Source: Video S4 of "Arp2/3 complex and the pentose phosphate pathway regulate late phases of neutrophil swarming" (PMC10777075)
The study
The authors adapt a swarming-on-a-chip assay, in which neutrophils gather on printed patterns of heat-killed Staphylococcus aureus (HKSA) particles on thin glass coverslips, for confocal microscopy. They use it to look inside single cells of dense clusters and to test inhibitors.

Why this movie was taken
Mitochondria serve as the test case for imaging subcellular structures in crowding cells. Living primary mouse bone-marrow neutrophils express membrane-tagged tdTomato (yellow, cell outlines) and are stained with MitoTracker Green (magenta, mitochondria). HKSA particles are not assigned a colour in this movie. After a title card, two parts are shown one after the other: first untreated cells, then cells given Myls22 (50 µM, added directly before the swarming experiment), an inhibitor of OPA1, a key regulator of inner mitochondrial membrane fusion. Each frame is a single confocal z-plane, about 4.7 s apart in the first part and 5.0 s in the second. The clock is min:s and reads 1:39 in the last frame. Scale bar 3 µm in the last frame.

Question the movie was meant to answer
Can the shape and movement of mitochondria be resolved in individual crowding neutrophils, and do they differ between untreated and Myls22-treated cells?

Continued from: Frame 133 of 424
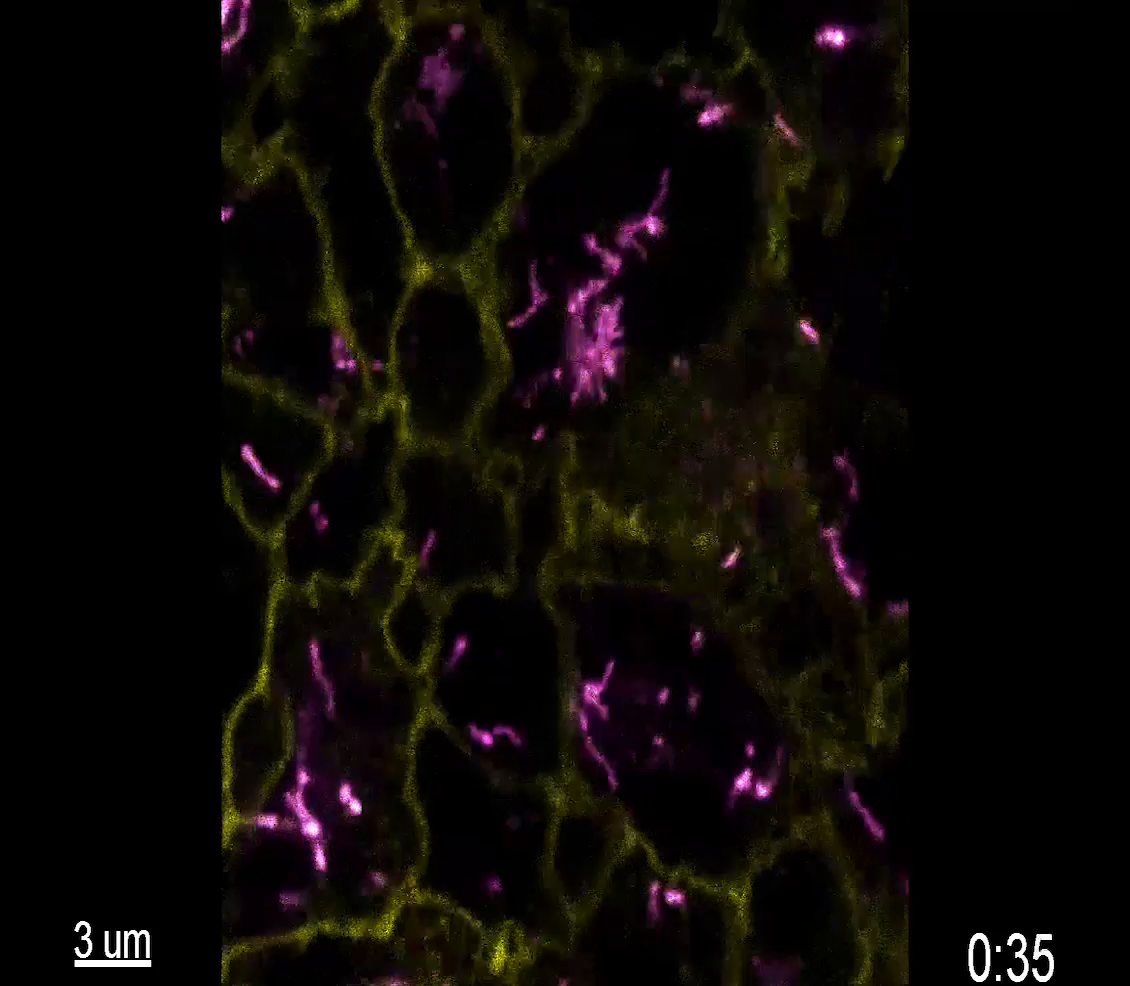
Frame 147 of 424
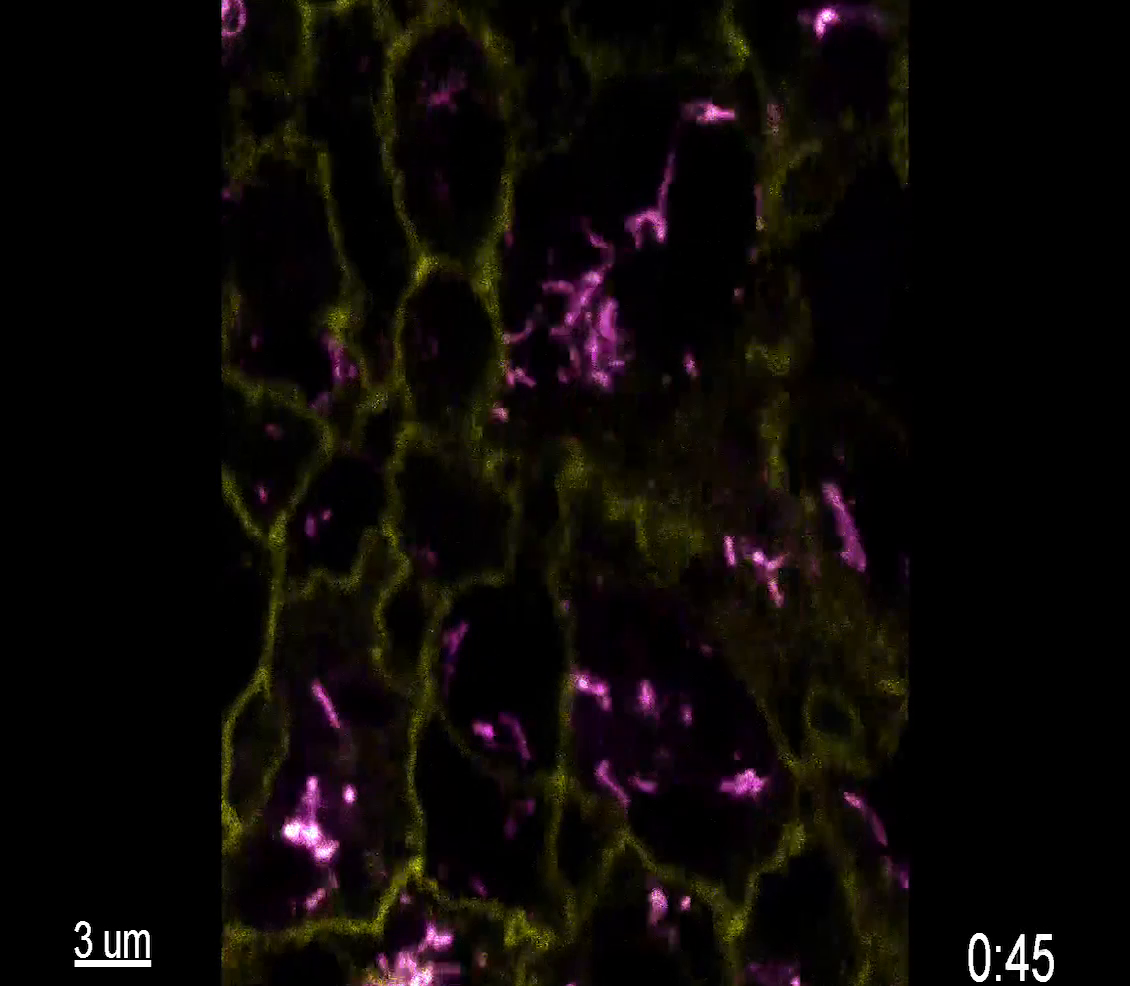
The untreated neutrophils keep stretching and folding long mitochondria, and a link that had vanished comes back. In the large upper cell, the end of the zigzag strand curls into a triangular loop at 0:40. By 0:45 a thin, straight tubule about 2.5 µm long again runs from this hooked piece to the clump near the cell's far edge, much as at 0:05 to 0:10. A tail had pointed along this path at every time point in between, so a tubule that had dipped out of the section has probably returned; motor-driven extension or re-fusion is possible but not needed. The link between the hook and the main cluster is meanwhile lost, and the bushy mass loosens into separate curved tubules.

In a lower cell, the crossed long mitochondrion shortens into a compact clump, probably by folding or tilting. The two-piece fission candidate stays split at 0:40, but only one thick rod remains in plane at 0:45, so fission is unproven.

Neighbours also move: a mitochondrial cluster appears beneath a shifting lower border, and a small membrane ring, probably a protrusion cut across, forms and then shrinks.

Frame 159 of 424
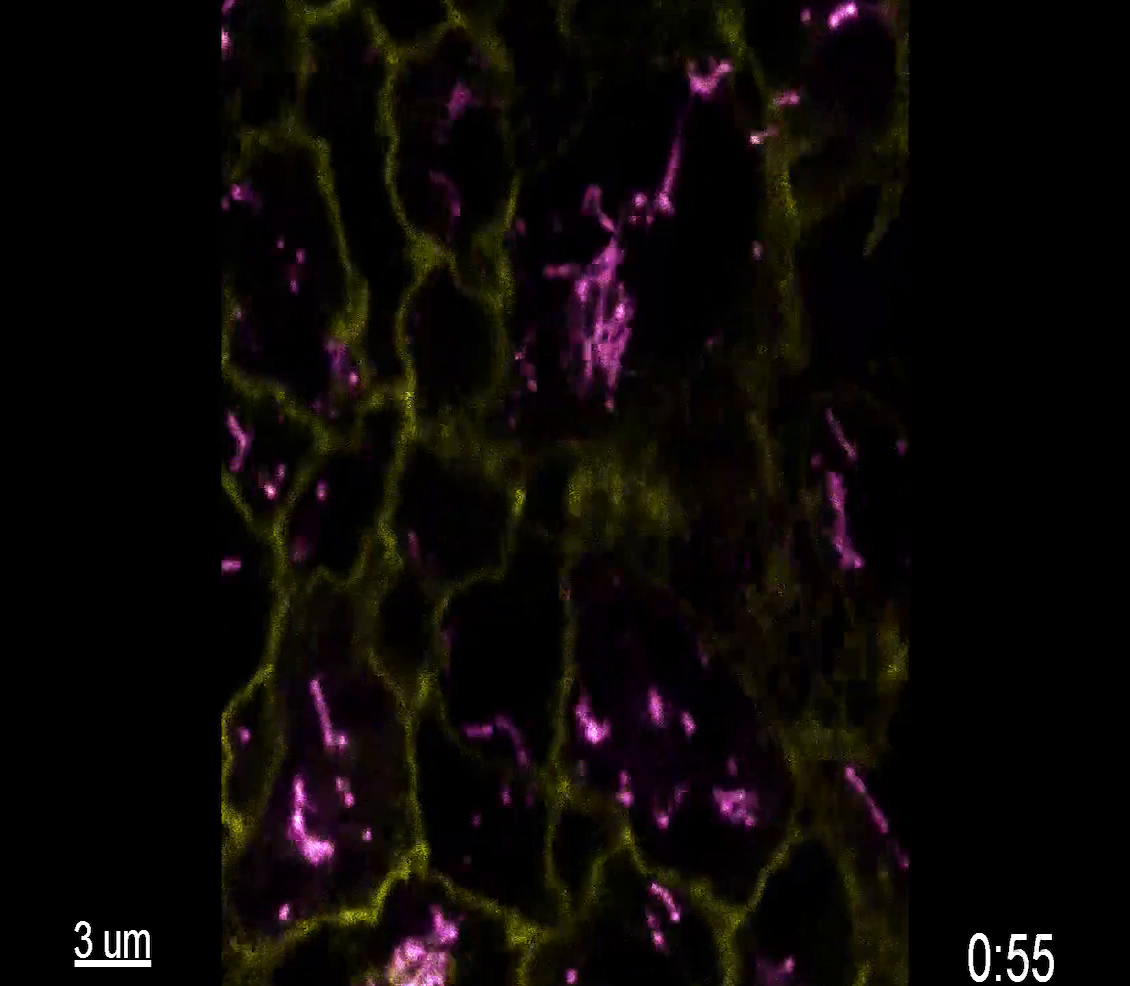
The untreated neutrophils are drawing some mitochondria into line. In the large upper cell, the bushy mass narrows into a bundle of roughly parallel tubules about 5 µm long. The thin straight tubule persists through 0:50 and 0:55, and both its outer clump and its hooked inner end move about 1 µm toward the cell edge while the cell's upper border stays nearly still. The strand thus travels as a unit inside the cell, which makes real transport likelier than tilting alone, whether by microtubule motors or by cytoplasmic flow.

In a lower cell, the compact clump branches out at 0:50 and reads as a hooked tubule at 0:55, showing that it hid extended mitochondria. The fission candidate probably shows its second piece again, still separated by slightly under 1 µm. The repeated gap keeps division possible, but a bridge outside the section could equally join the two pieces.

A nearby branched mitochondrion looks beaded at 0:50 and is gone at 0:55, as the neighbouring membrane ring also disappears. A shifting cell edge or protrusion probably carried them out of plane.

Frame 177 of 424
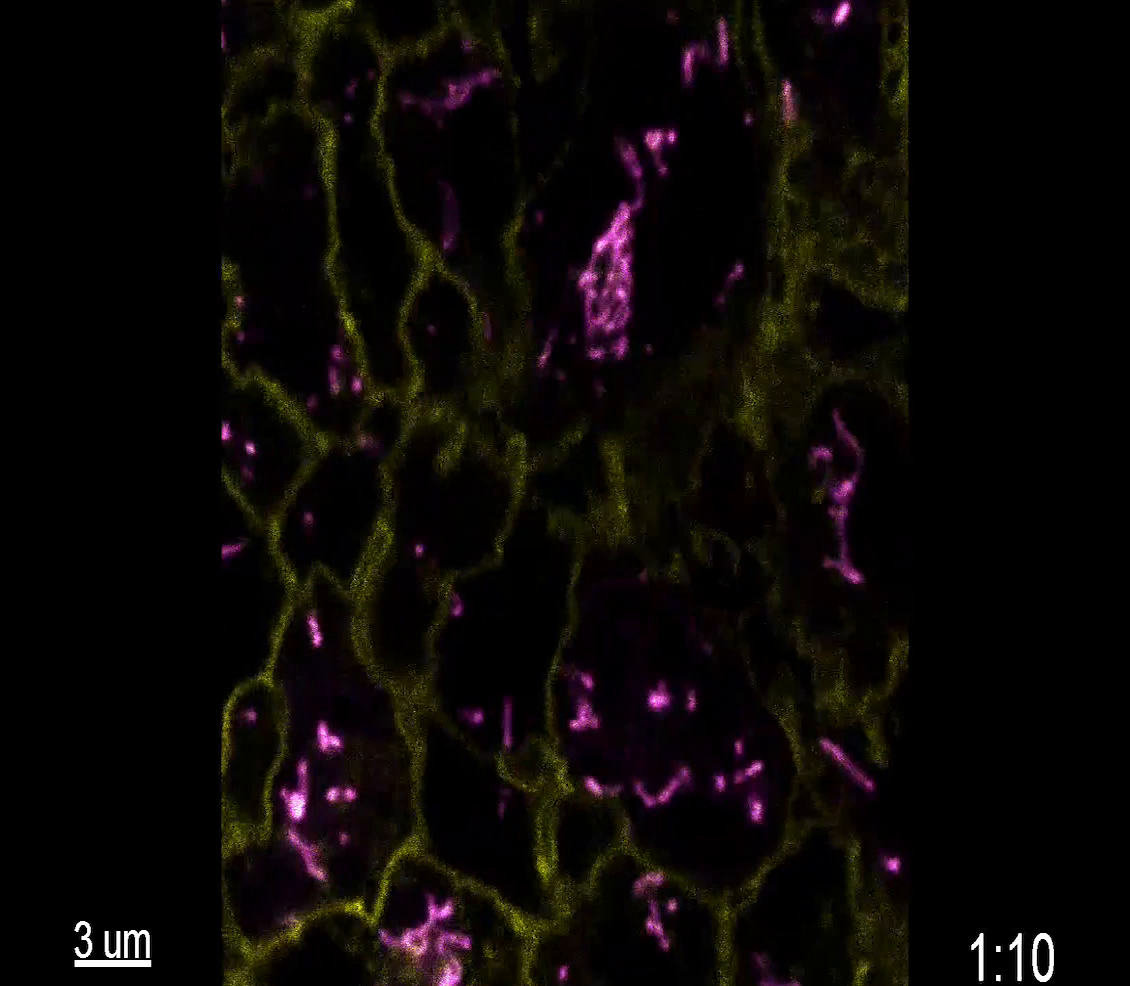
The untreated neutrophils keep long mitochondria connected through repeated folding, and the fission candidate now looks much weaker. Its two pieces form one continuous, branched tubule at 1:00, which persists to 1:10 at about 5 µm long. A bridge bending back into the section explains this most simply; fission followed by rapid re-fusion cannot be excluded.

In the large upper cell, a strand joins the parallel bundle to the straight tubule at 1:00. That link is lost at 1:05, and by 1:10 the bundle has tightened into a mesh with a new neck, while the straight tubule has shrunk to short rods near the cell edge. Tilting or retraction could explain that loss.

In a lower cell with a nearly stationary outline, scattered dots give way to zigzag tubules, so some "fragments" were probably cross-sections. These tubules skirt a dark, mitochondria-free zone next to the lower border, probably a nuclear lobe. A small membrane loop beside this cell is probably a neighbour's protrusion.

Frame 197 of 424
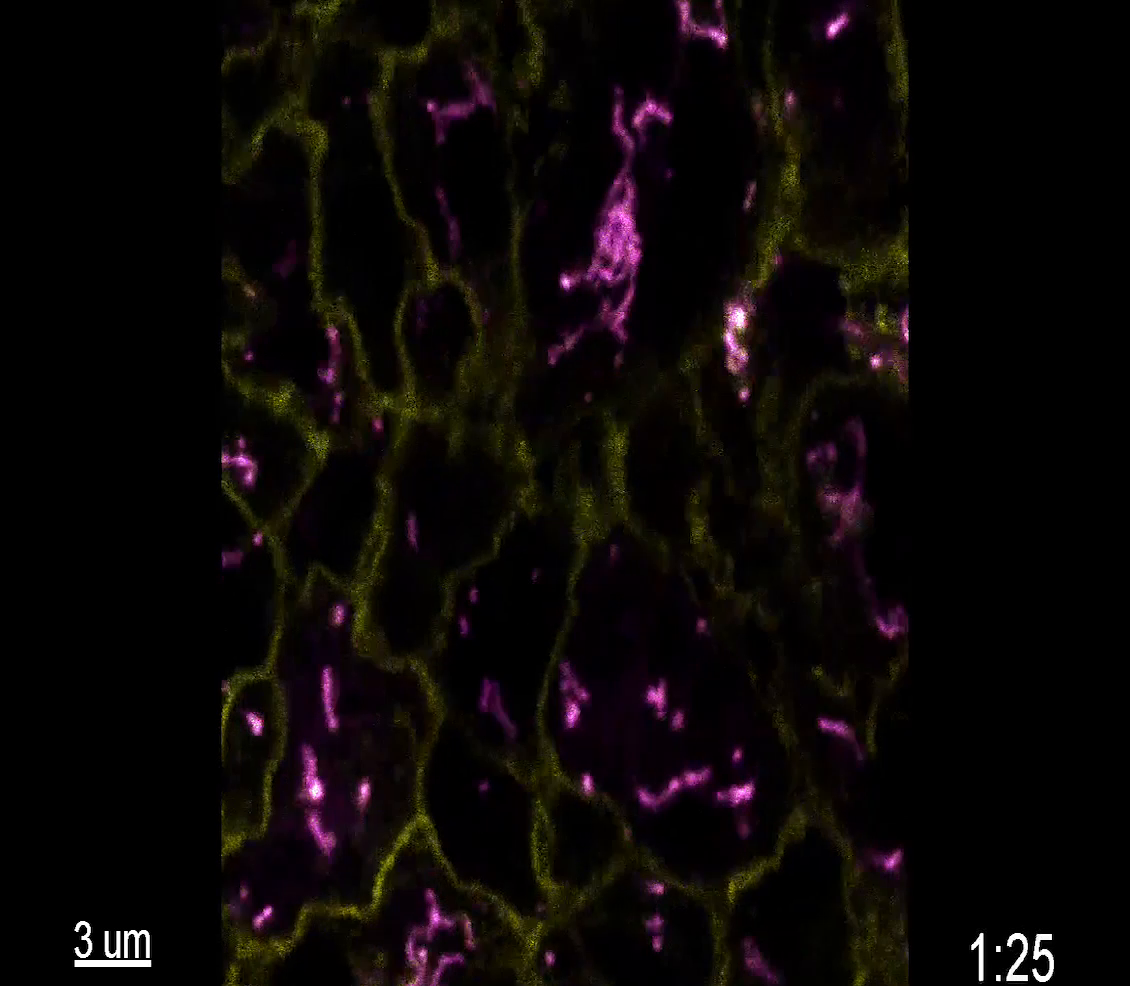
The untreated neutrophils keep a connected mitochondrial network through another round of folding. In the large upper cell, the mesh's neck turns into a beaded chain at 1:15, then a smooth thin tubule at 1:20 as the mesh balls up. By 1:25 the mass is a spindle about 8 µm long, with a forked tip and trailing strands. Beading can precede fission, but here a smooth connection returns within 5 s, so changing focus or tubule shape fits better.

The former fission candidate fades and loops, yet at 1:25 a dim strand still leads from its loop to a hooked end, further weakening the case for division.

At that large cell's border, a bright mitochondrial cluster appears at 1:20 and lengthens to about 2 µm as the adjoining membranes shift. Its overlap with membrane signal suggests mitochondria squeezed into a thin cell region; the shifting edge probably brought them into the section. Below, the small membrane loop is gone, as expected of a short-lived protrusion.

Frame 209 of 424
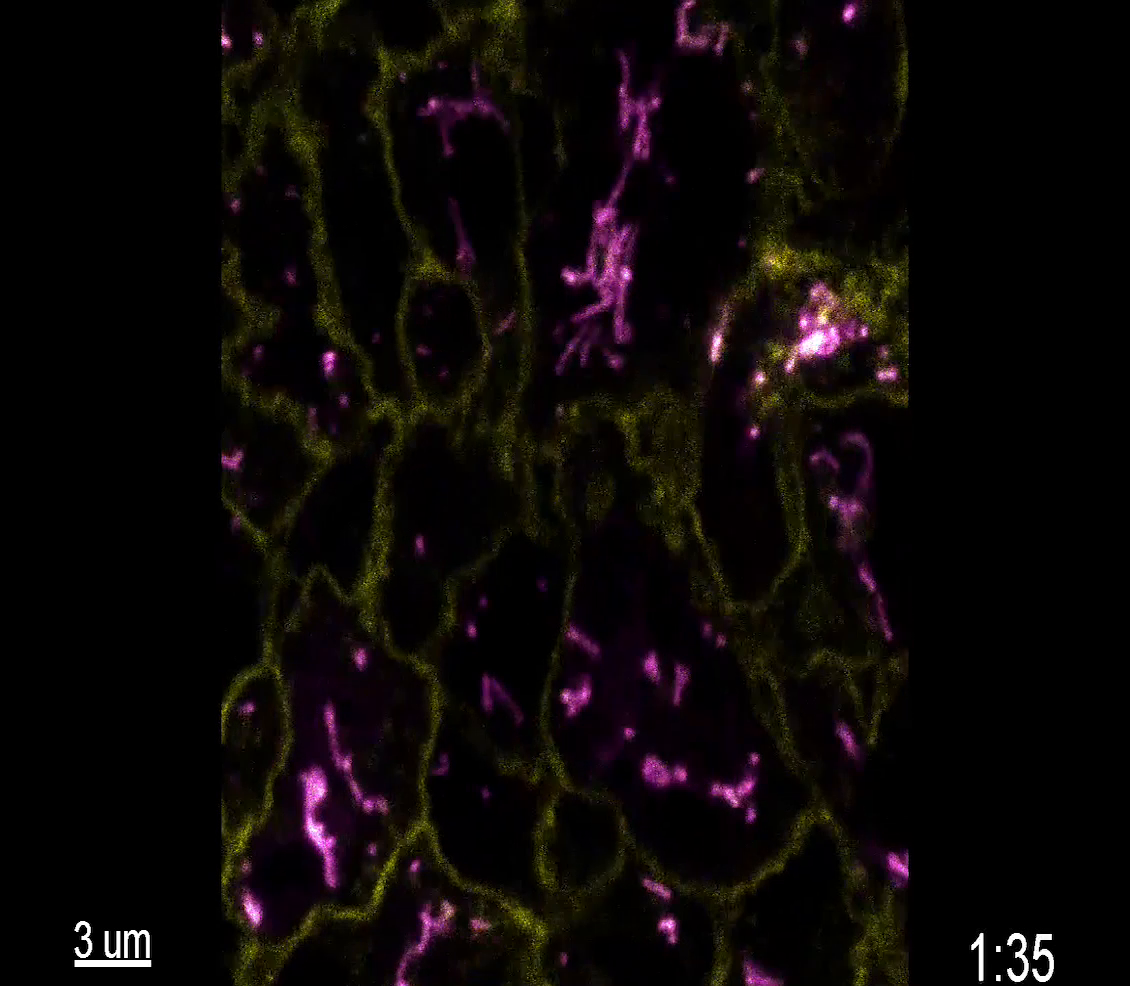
The untreated neutrophils still keep extended mitochondria as one part of the crowd shifts. In the large upper cell, the spindle's lower strands break up in the section at 1:30, then return at 1:35 as a brush of roughly parallel tubules. A thin, straight neck persists through both time points, joining the brush to an upper bundle over about 9 µm. Such splaying fits a folded network loosening better than fragmentation.

In a lower cell, a short rod bends toward a separate dot and by 1:35 they form one tubule about 4 µm long. They were probably parts of the same mitochondrion, though fusion is possible. The former fission candidate again shows its loop leading to a thin tail.

Beside the large cell, a bright mitochondrial cluster moves into a formerly dark area while the border cluster thins to a rod. A rounded, largely mitochondria-free lobe becomes outlined below, probably a protrusion pushing between neighbours. There, cell movement clearly contributes.

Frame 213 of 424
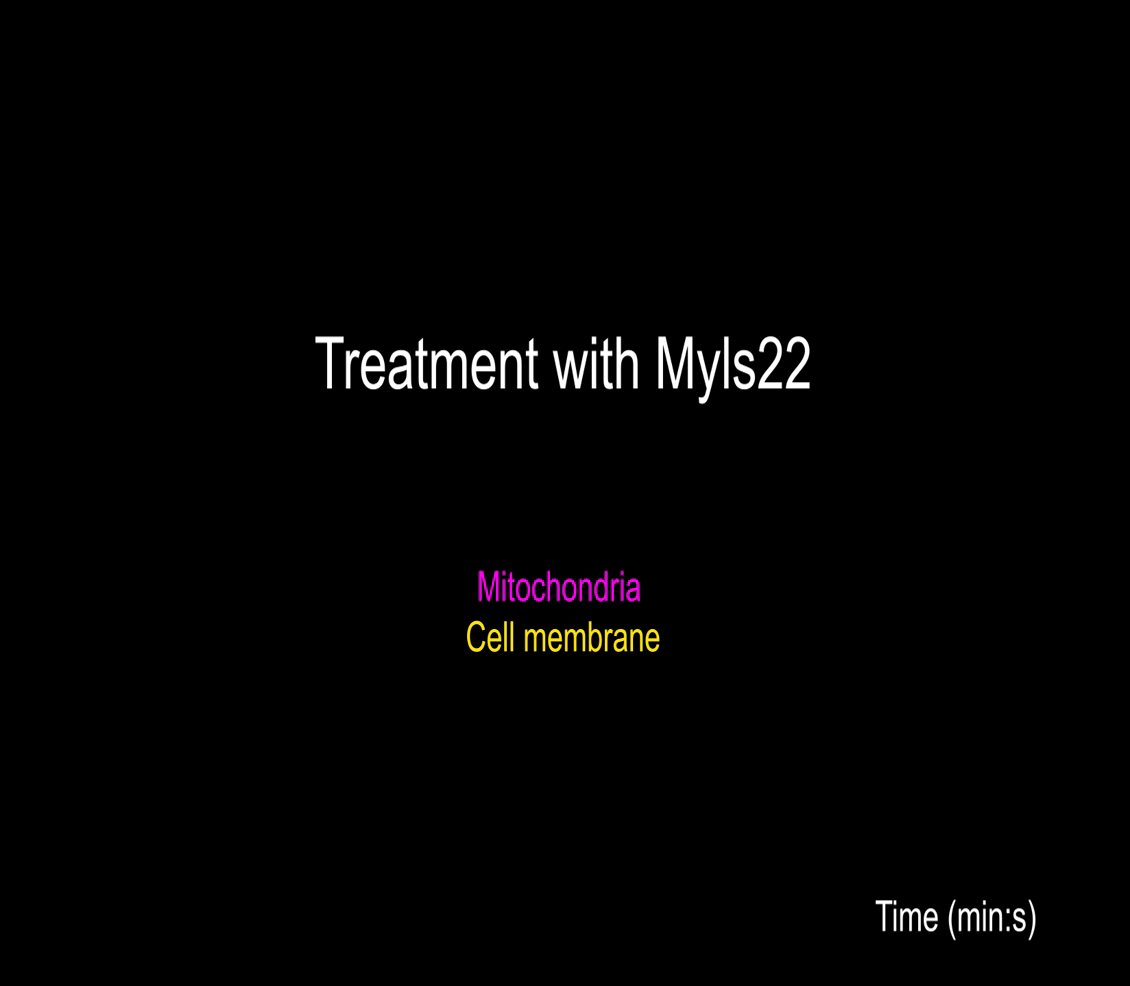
The movie now turns to neutrophils whose OPA1 is inhibited, but this title card shows no cells, so no drug effect can be judged yet. The untreated cells ended with long, flexible tubules that repeatedly folded and reconnected in the section, and with no division that could be confirmed.

Myls22 should not cut mitochondria directly. It should block inner-membrane fusion while fission, driven by DRP1 in other cells, continues, so fragments would accumulate only as fast as division proceeds; in leukaemia cells the drug does shorten mitochondria (PMC10079528). OPA1 loss elsewhere also disturbs cristae, which this stain cannot resolve here. The drug was added before swarming, so exposure probably began well before this part's clock.

Convincing fragmentation would be short rods or spheres that stay separate over many time points and in several cells. These are different cells, so this is a comparison between groups, not before and after.

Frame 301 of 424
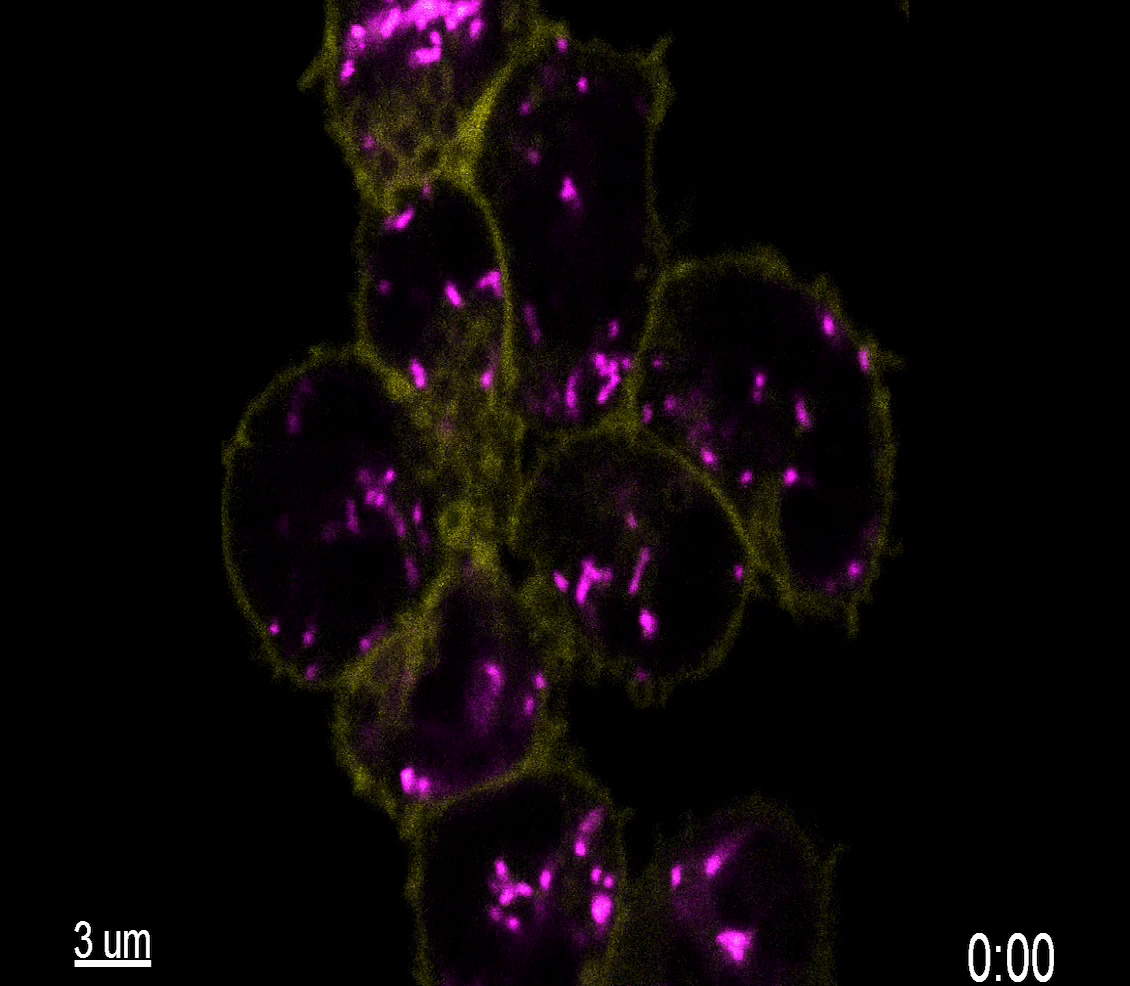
The Myls22-treated neutrophils begin with mitochondria that are mostly short rods and dots about 0.5 to 1.5 µm long, scattered through several cells. The untreated cells, by contrast, had more tubules of 2 to 4 µm at their own baseline, alongside short pieces. This is the direction expected if fission continues while OPA1-dependent inner-membrane fusion is blocked.

The shift is not complete. One rounded cell holds a branched piece nearly 2 µm across and a straight rod of about 1.3 µm, its left-hand neighbour has a faint, broken curve that may be a longer tubule, and the uppermost cell has a dense mass that cannot be resolved. Dots can also be tubules cut across, so the test is whether they stay separate.

These cells are rounder and less tightly packed, with open space beside them and short protrusions on free edges. Mottled membrane between them probably marks folded or overlapping surfaces. The looser packing may be a drug effect or simply a different part of the swarm, and by itself could alter how mitochondria lie in the section.

